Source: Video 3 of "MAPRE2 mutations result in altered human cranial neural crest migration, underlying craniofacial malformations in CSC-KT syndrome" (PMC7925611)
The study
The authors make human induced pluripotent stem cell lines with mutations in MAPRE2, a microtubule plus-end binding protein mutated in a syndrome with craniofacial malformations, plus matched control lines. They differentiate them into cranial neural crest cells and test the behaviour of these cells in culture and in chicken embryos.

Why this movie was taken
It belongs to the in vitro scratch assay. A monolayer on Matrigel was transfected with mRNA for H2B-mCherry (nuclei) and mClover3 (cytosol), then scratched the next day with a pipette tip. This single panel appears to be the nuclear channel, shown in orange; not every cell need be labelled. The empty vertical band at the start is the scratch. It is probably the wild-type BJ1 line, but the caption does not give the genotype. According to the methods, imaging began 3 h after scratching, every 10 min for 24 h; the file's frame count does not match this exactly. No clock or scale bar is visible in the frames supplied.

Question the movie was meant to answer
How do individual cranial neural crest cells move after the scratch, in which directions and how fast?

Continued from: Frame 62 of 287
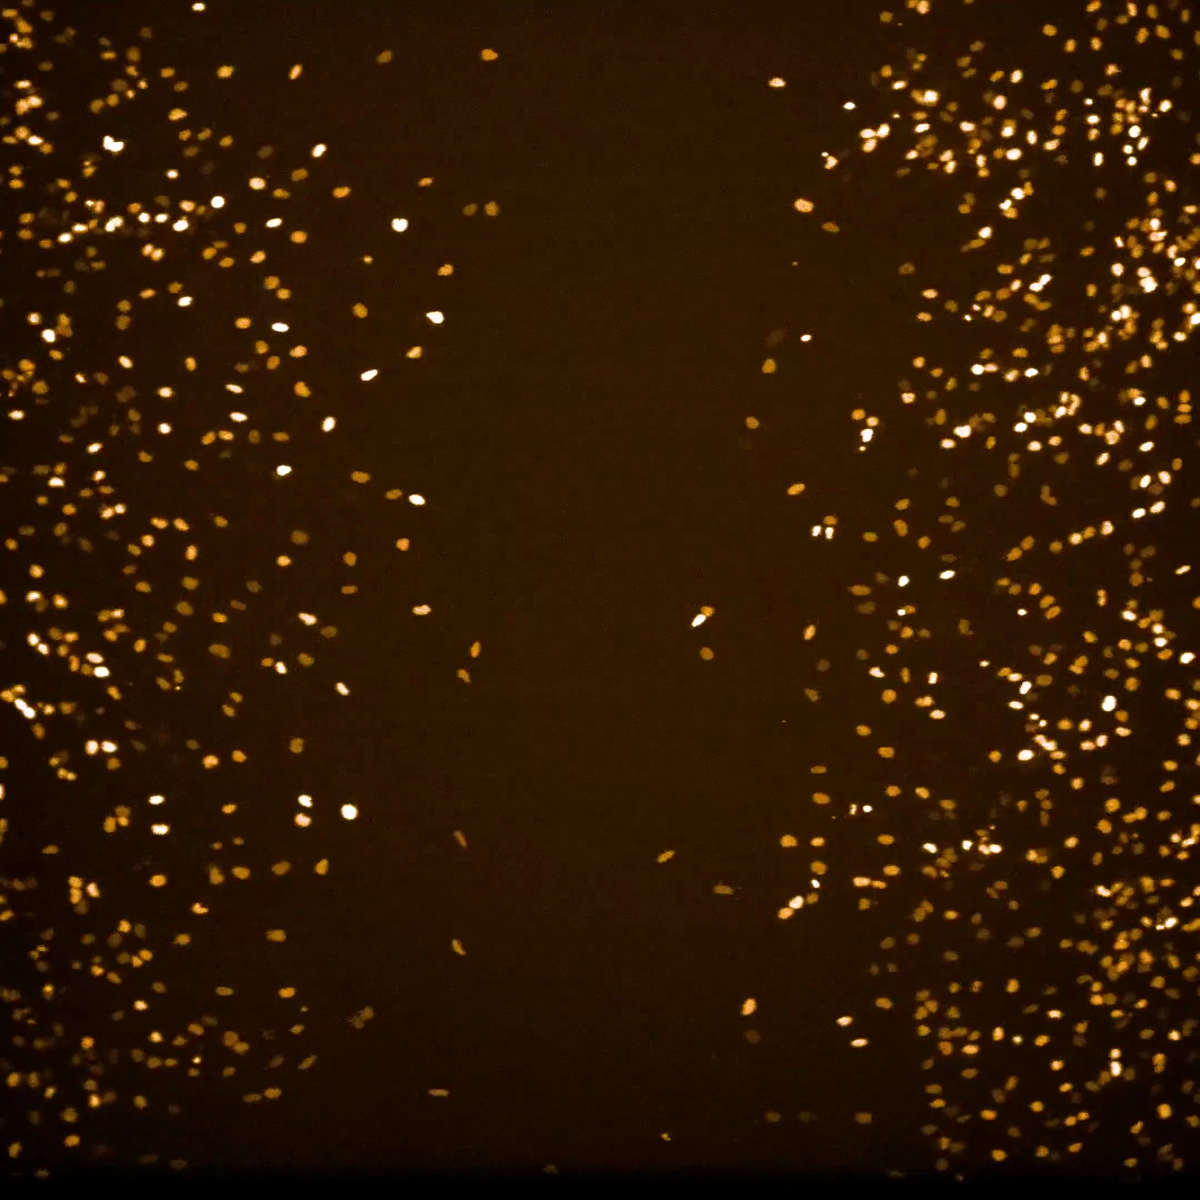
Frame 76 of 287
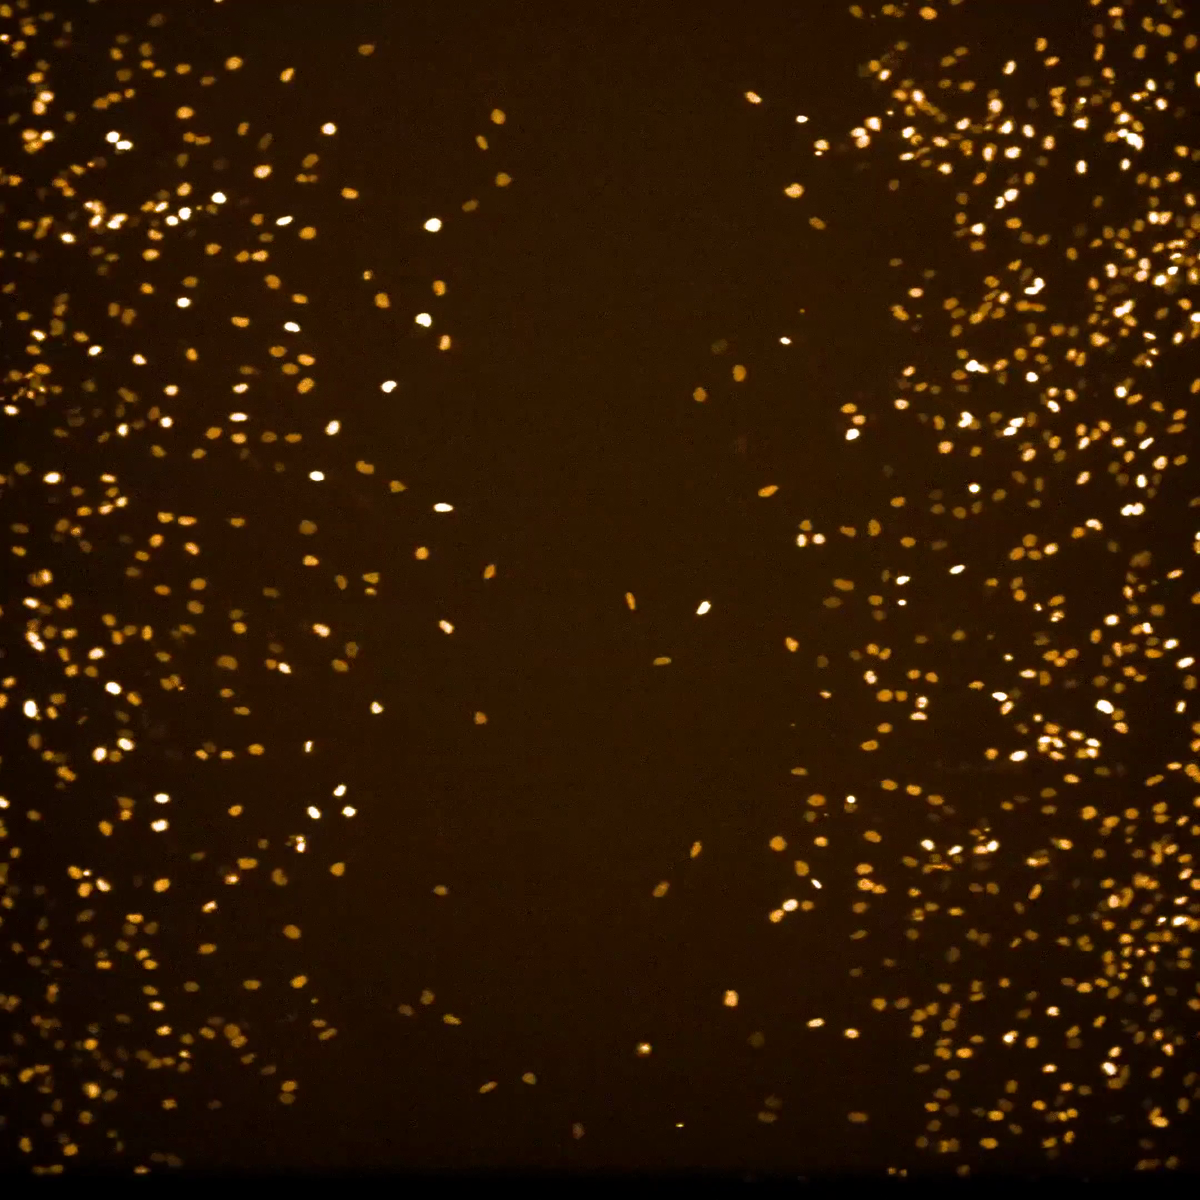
The cells are exchanging places at the front, so leadership is a passing state rather than a fixed cell type. On the denser margin, the almost-touching pair has now separated: the dim follower slips past the bright leader and runs about five nuclear lengths into the gap, while the leader stays put or backs slightly. Their cytosols overlap until about frame 68 in the companion movie, so contact lasted over an hour and the follower crossed its partner instead of recoiling. Lower on that margin, a leader retreats about two lengths as its follower takes the lead; a thin bridge joins the two for much of this time. On the sparser margin, two cells in contact until about frame 64 part in opposite directions along the edge, fitting repulsion better than crowding alone. In other neural crest, N-cadherin contacts lower Rac1 and protrusion at the contact and raise Rac1 at the free edge (PMC2913244).

Lower on the sparser margin, a bright leader rounds up and divides at about frame 74, so it stops leading for reasons unrelated to its neighbours. Just behind it another cell dies: its nucleus breaks into small bodies as the cell blebs in brightfield. The close upper pair loosens slightly. The two populations approach but have not met.

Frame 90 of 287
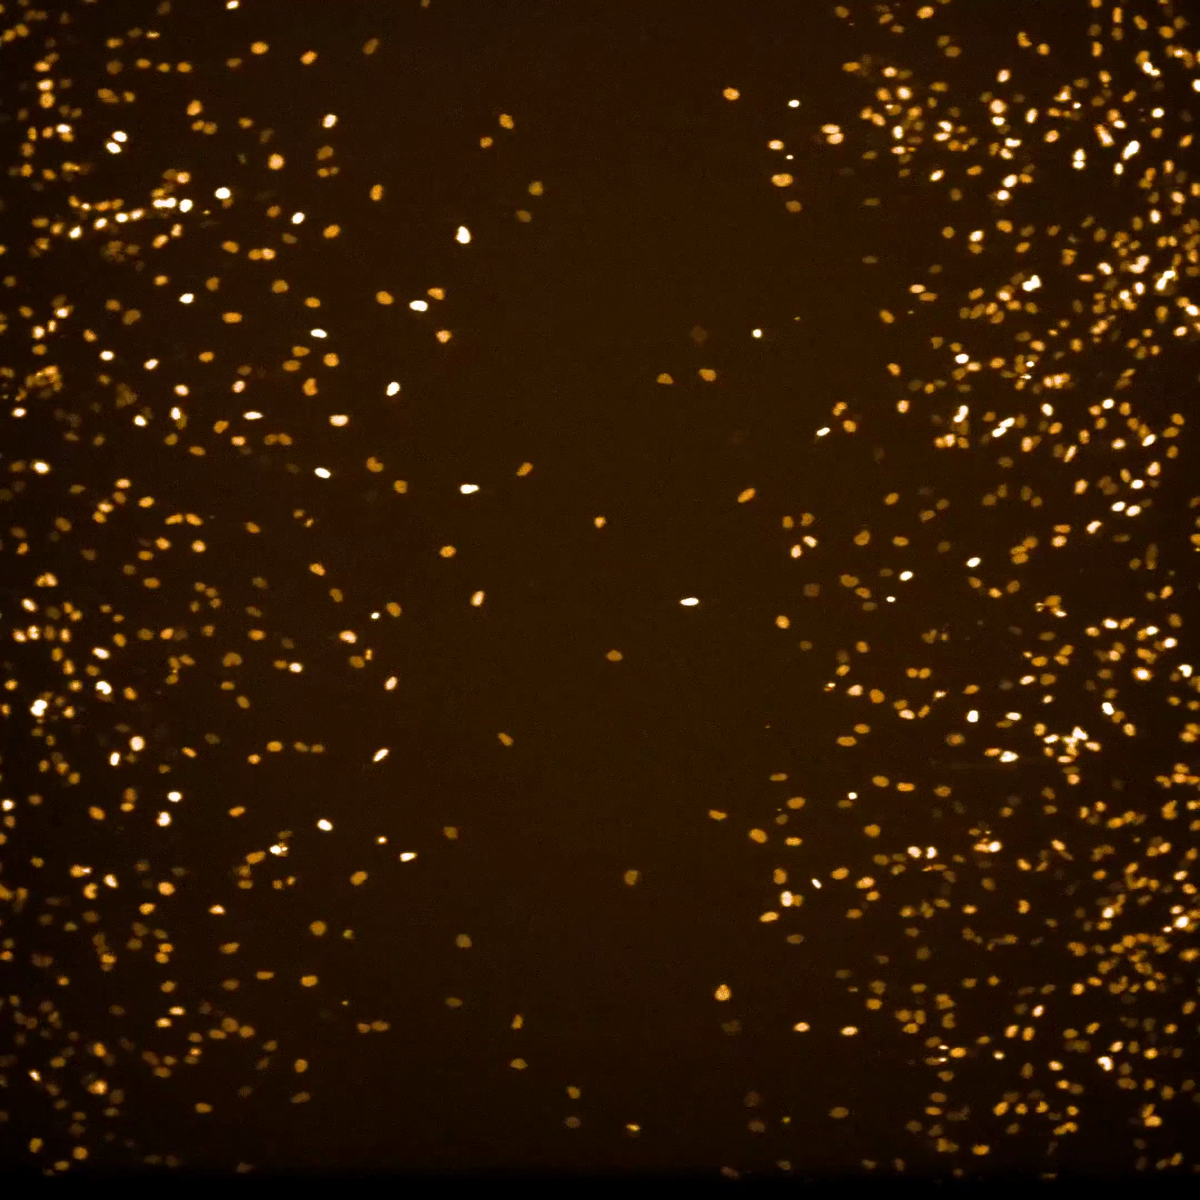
The cells continue to disperse, and the clearest case is a close trio of bright nuclei on the sparser margin. Its members spread from about two nuclear lengths apart to as much as six or seven: two move into the gap on diverging paths while the third lags. The two divergent cells are sisters, born when the bright leader divided at about frame 74, so their spindle began the separation. Crawling then carries them on, and repulsion between them could add to it but is not needed.

On the denser margin, the cell that overtook the bright leader now runs mainly along the strip. The leader resumes slow gapward movement only late, while the third cell advances about three lengths, so this group also fans out. Farther along, two leaders move inward at nearly constant spacing, so neighbours need not disperse.

Several front nuclei opposite barely move, yet one travels about seven lengths in a little over an hour, mostly along the edge, the fastest labelled cell so far. It and the overtaking cell are now roughly six lengths apart, and in the cytosol movie of this field clear matrix still lies between them.

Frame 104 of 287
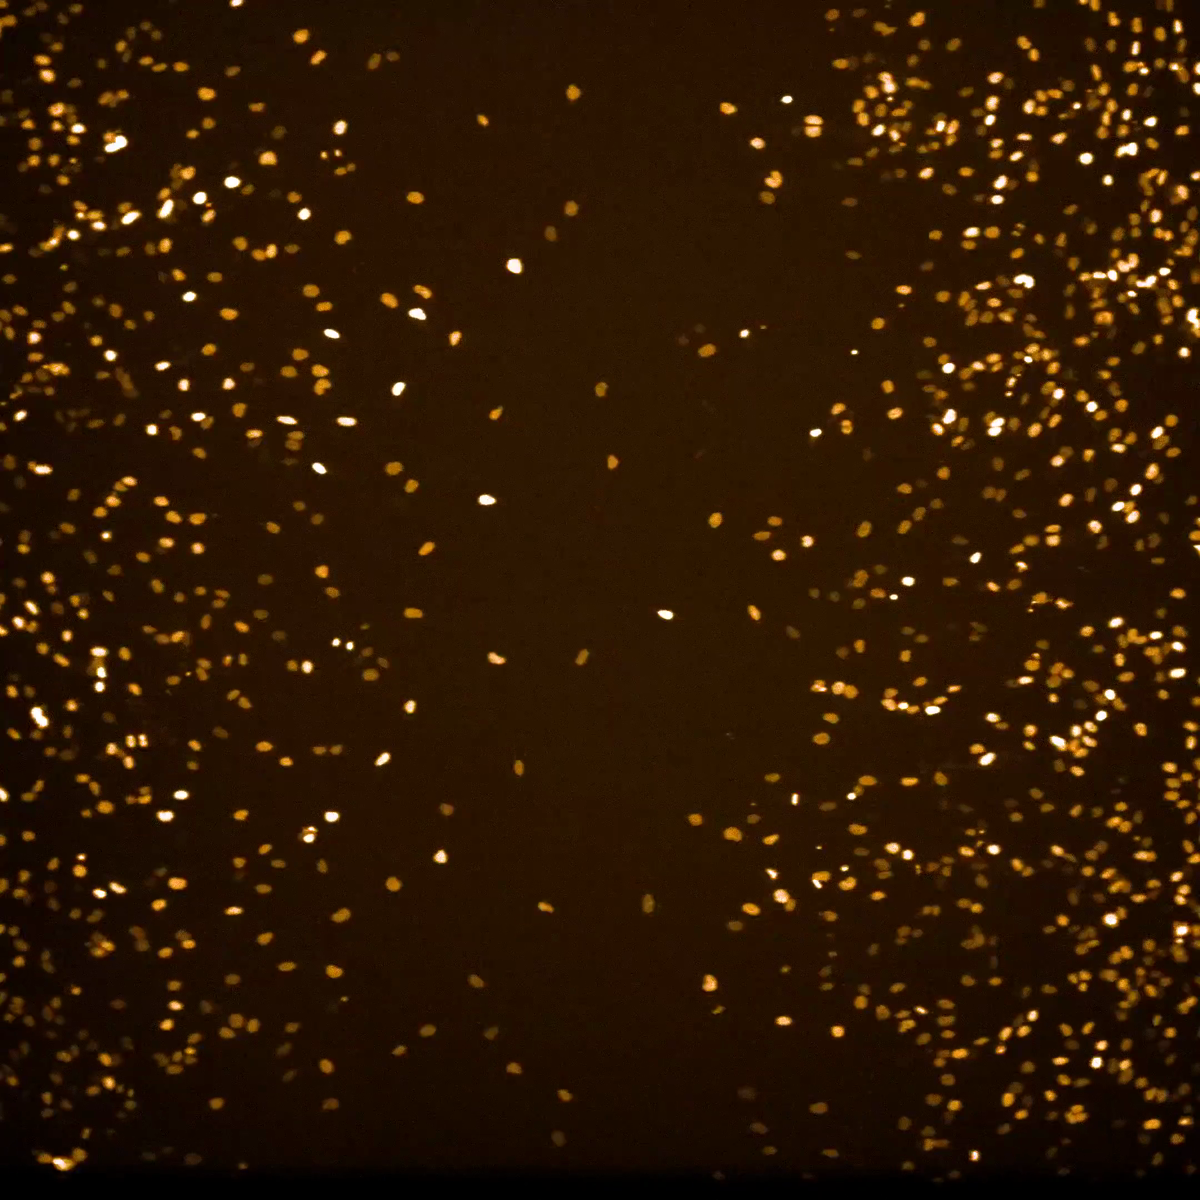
Most leaders still travel singly, and the two populations are beginning to interleave in the middle of the gap without forming a new sheet there. Two pairs of nuclei loosen sharply. On the denser margin, a dim leader steadily runs about four nuclear lengths into the gap while its companion first follows, then turns back, so their spacing roughly triples. On the sparser margin, the foremost upper cell gains a similar distance as its partner stays near the edge. The denser-side companion is not alone: brightfield shows unlabelled cells around it and one dividing beside it at about frames 98 to 102, so repulsion between the two labelled cells is only one possible reason for its turn.

A nearby pair on the sparser side instead moves gapward together, ending at nearly its starting spacing, so proximity does not dictate dispersal.

In mid-gap, the runaway leader and a cell moving along the strip draw within about five lengths of each other. Neither has visibly recoiled, and the cytosol movie of this field shows that their bodies do not yet touch. The bright leader on the denser side creeps only one or two lengths despite open matrix.

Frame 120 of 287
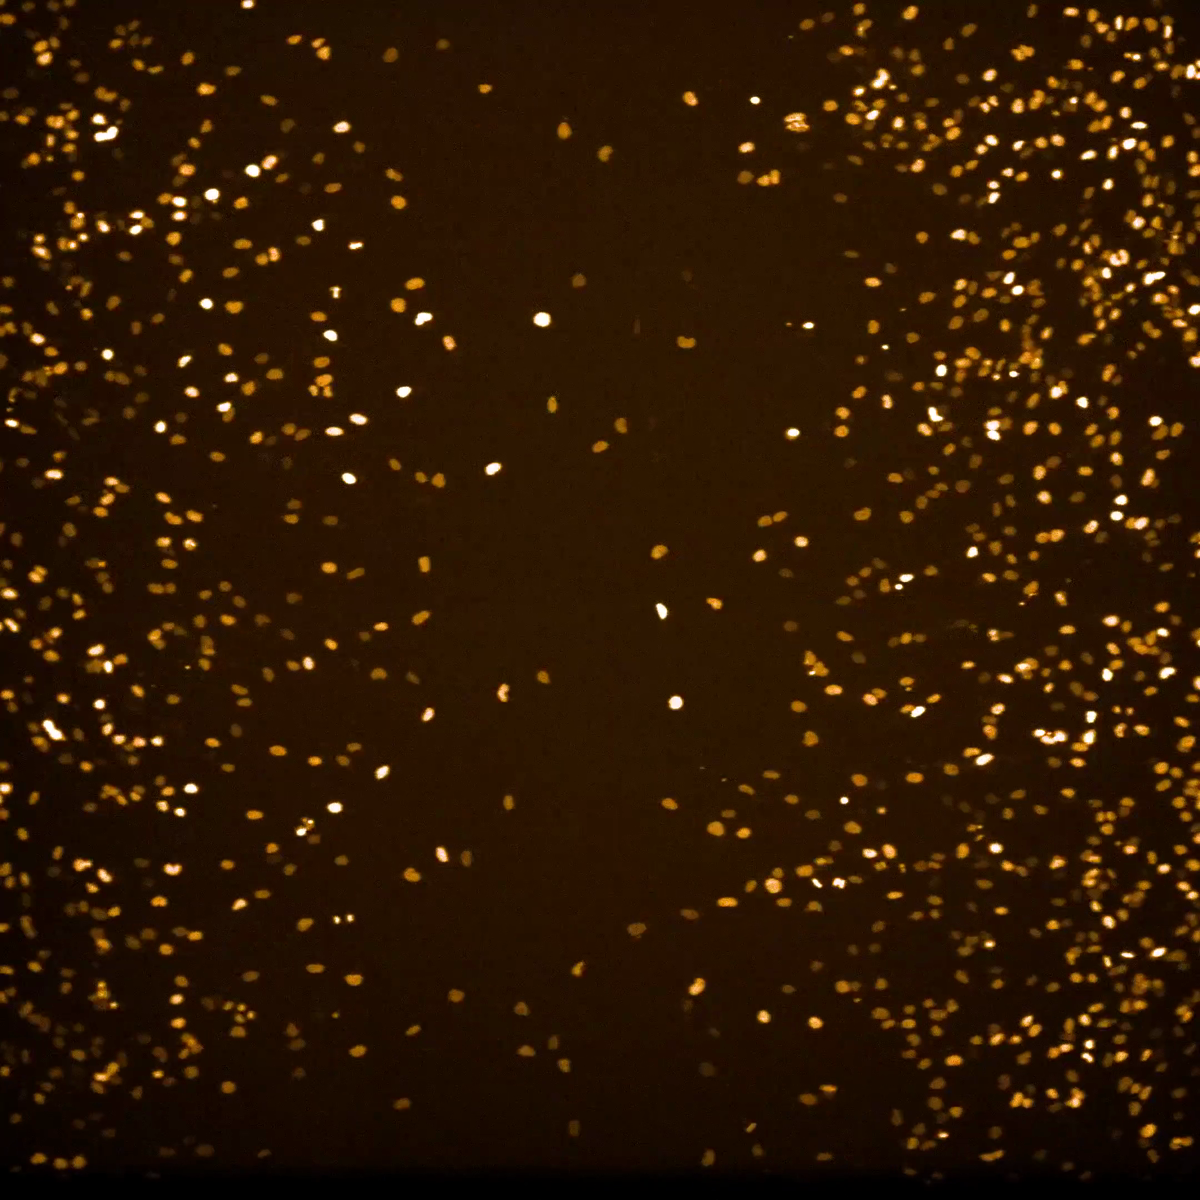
The cells deepest in the gap are now meeting others arriving from elsewhere, so open space no longer lies only ahead of them. The two mid-gap migrants close from about five nuclear lengths to roughly two and remain near each other, nuclei now offset as if slipping past. In the cytosol movie of this field their bodies touch from about frame 108, so they have been in contact for about an hour without a clear recoil, and brightfield shows unlabelled cells joining them. Contact inhibition is therefore slow, weak or not engaged here. A third cell, from the sparser margin, gains about four lengths toward them.

On the denser margin, the foremost bright cell barely advances although matrix lies ahead, while two followers gain about three to five lengths and come up behind it. Its stall probably reflects unstable polarity or slow adhesion release. Opposite, two bright leaders travel mainly along the edge toward each other, remaining far apart.

The brilliant round nucleus near the stalled cell appears abruptly, without a track leading to it. It is probably a loose cell drifting in, and should not be counted as a migrant or daughter.

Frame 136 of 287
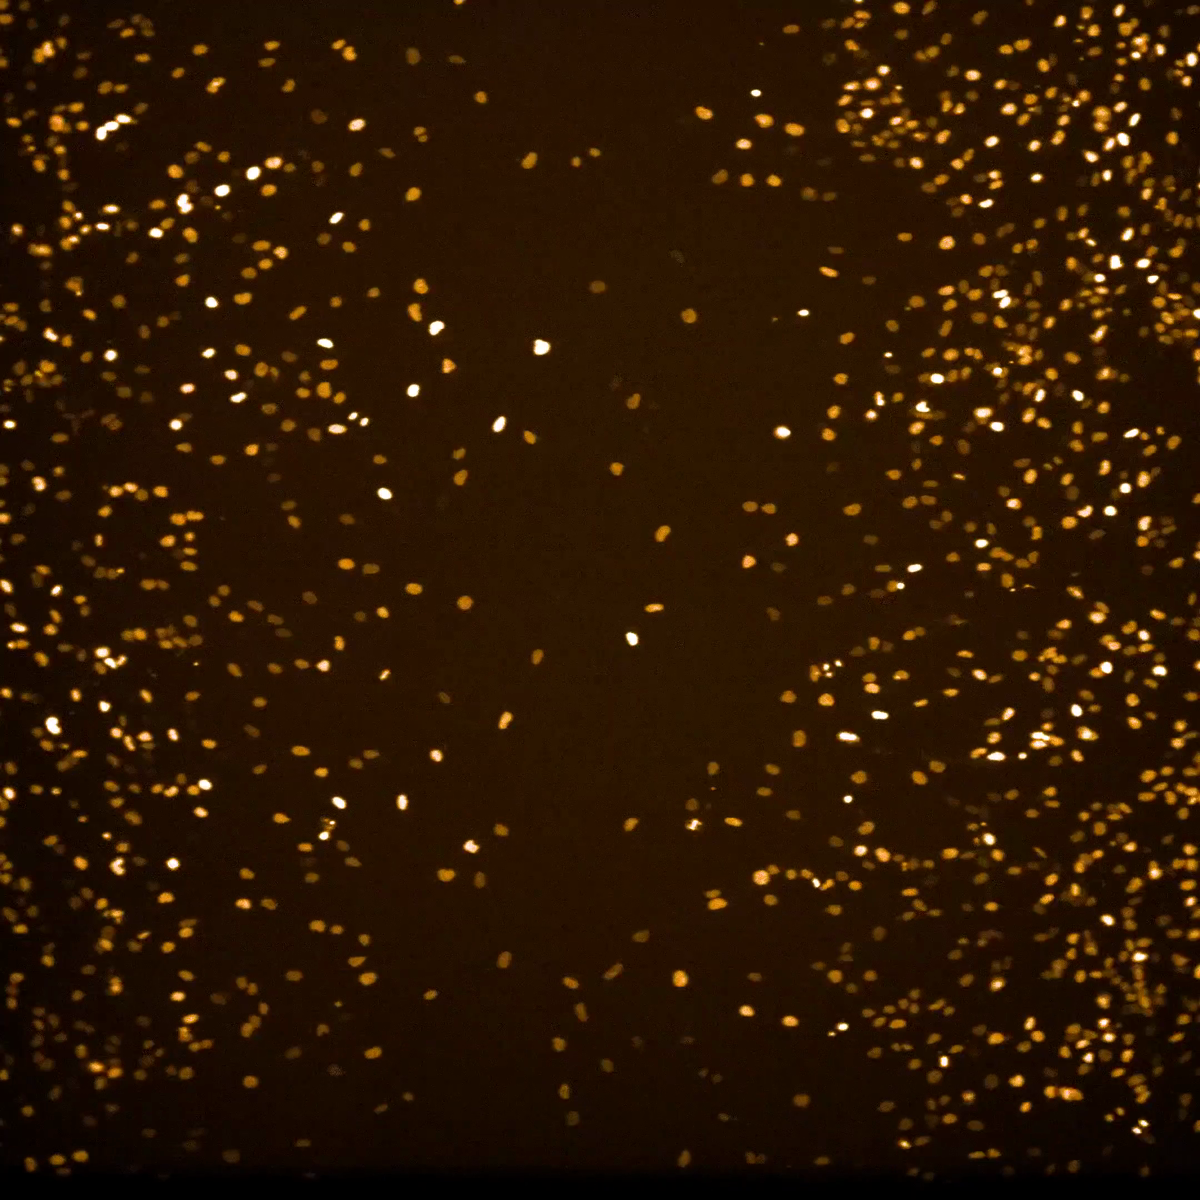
The pair of cells that had met in mid-gap now separates, so their closeness was temporary. Their nuclei move apart along the strip in opposite directions, from about two nuclear lengths to five. The cytosol movie of this field shows the bodies in contact for a little over an hour and clear of each other by about frame 124. This fits delayed contact inhibition, in which each cell must repolarise before its nucleus visibly turns. Unlabelled cells, visible in brightfield, also crowd this encounter, so the pair may not have responded to each other alone. The third migrant backs toward the sparser margin instead of joining them.

Pausing proves reversible on the denser margin. The stalled bright leader resumes, moving obliquely about three lengths into the gap, while a dimmer follower moves faster and narrows their spacing without either recoiling. The brilliant round object near it soon vanishes, supporting a loose cell rather than a migrant. On the sparser side, two bright mid-gap cells travel mainly along the strip.

Deep in the denser layer, one bright nucleus resolves into two parallel bars that move apart, most likely anaphase, so proliferation continues behind the migrating cells.

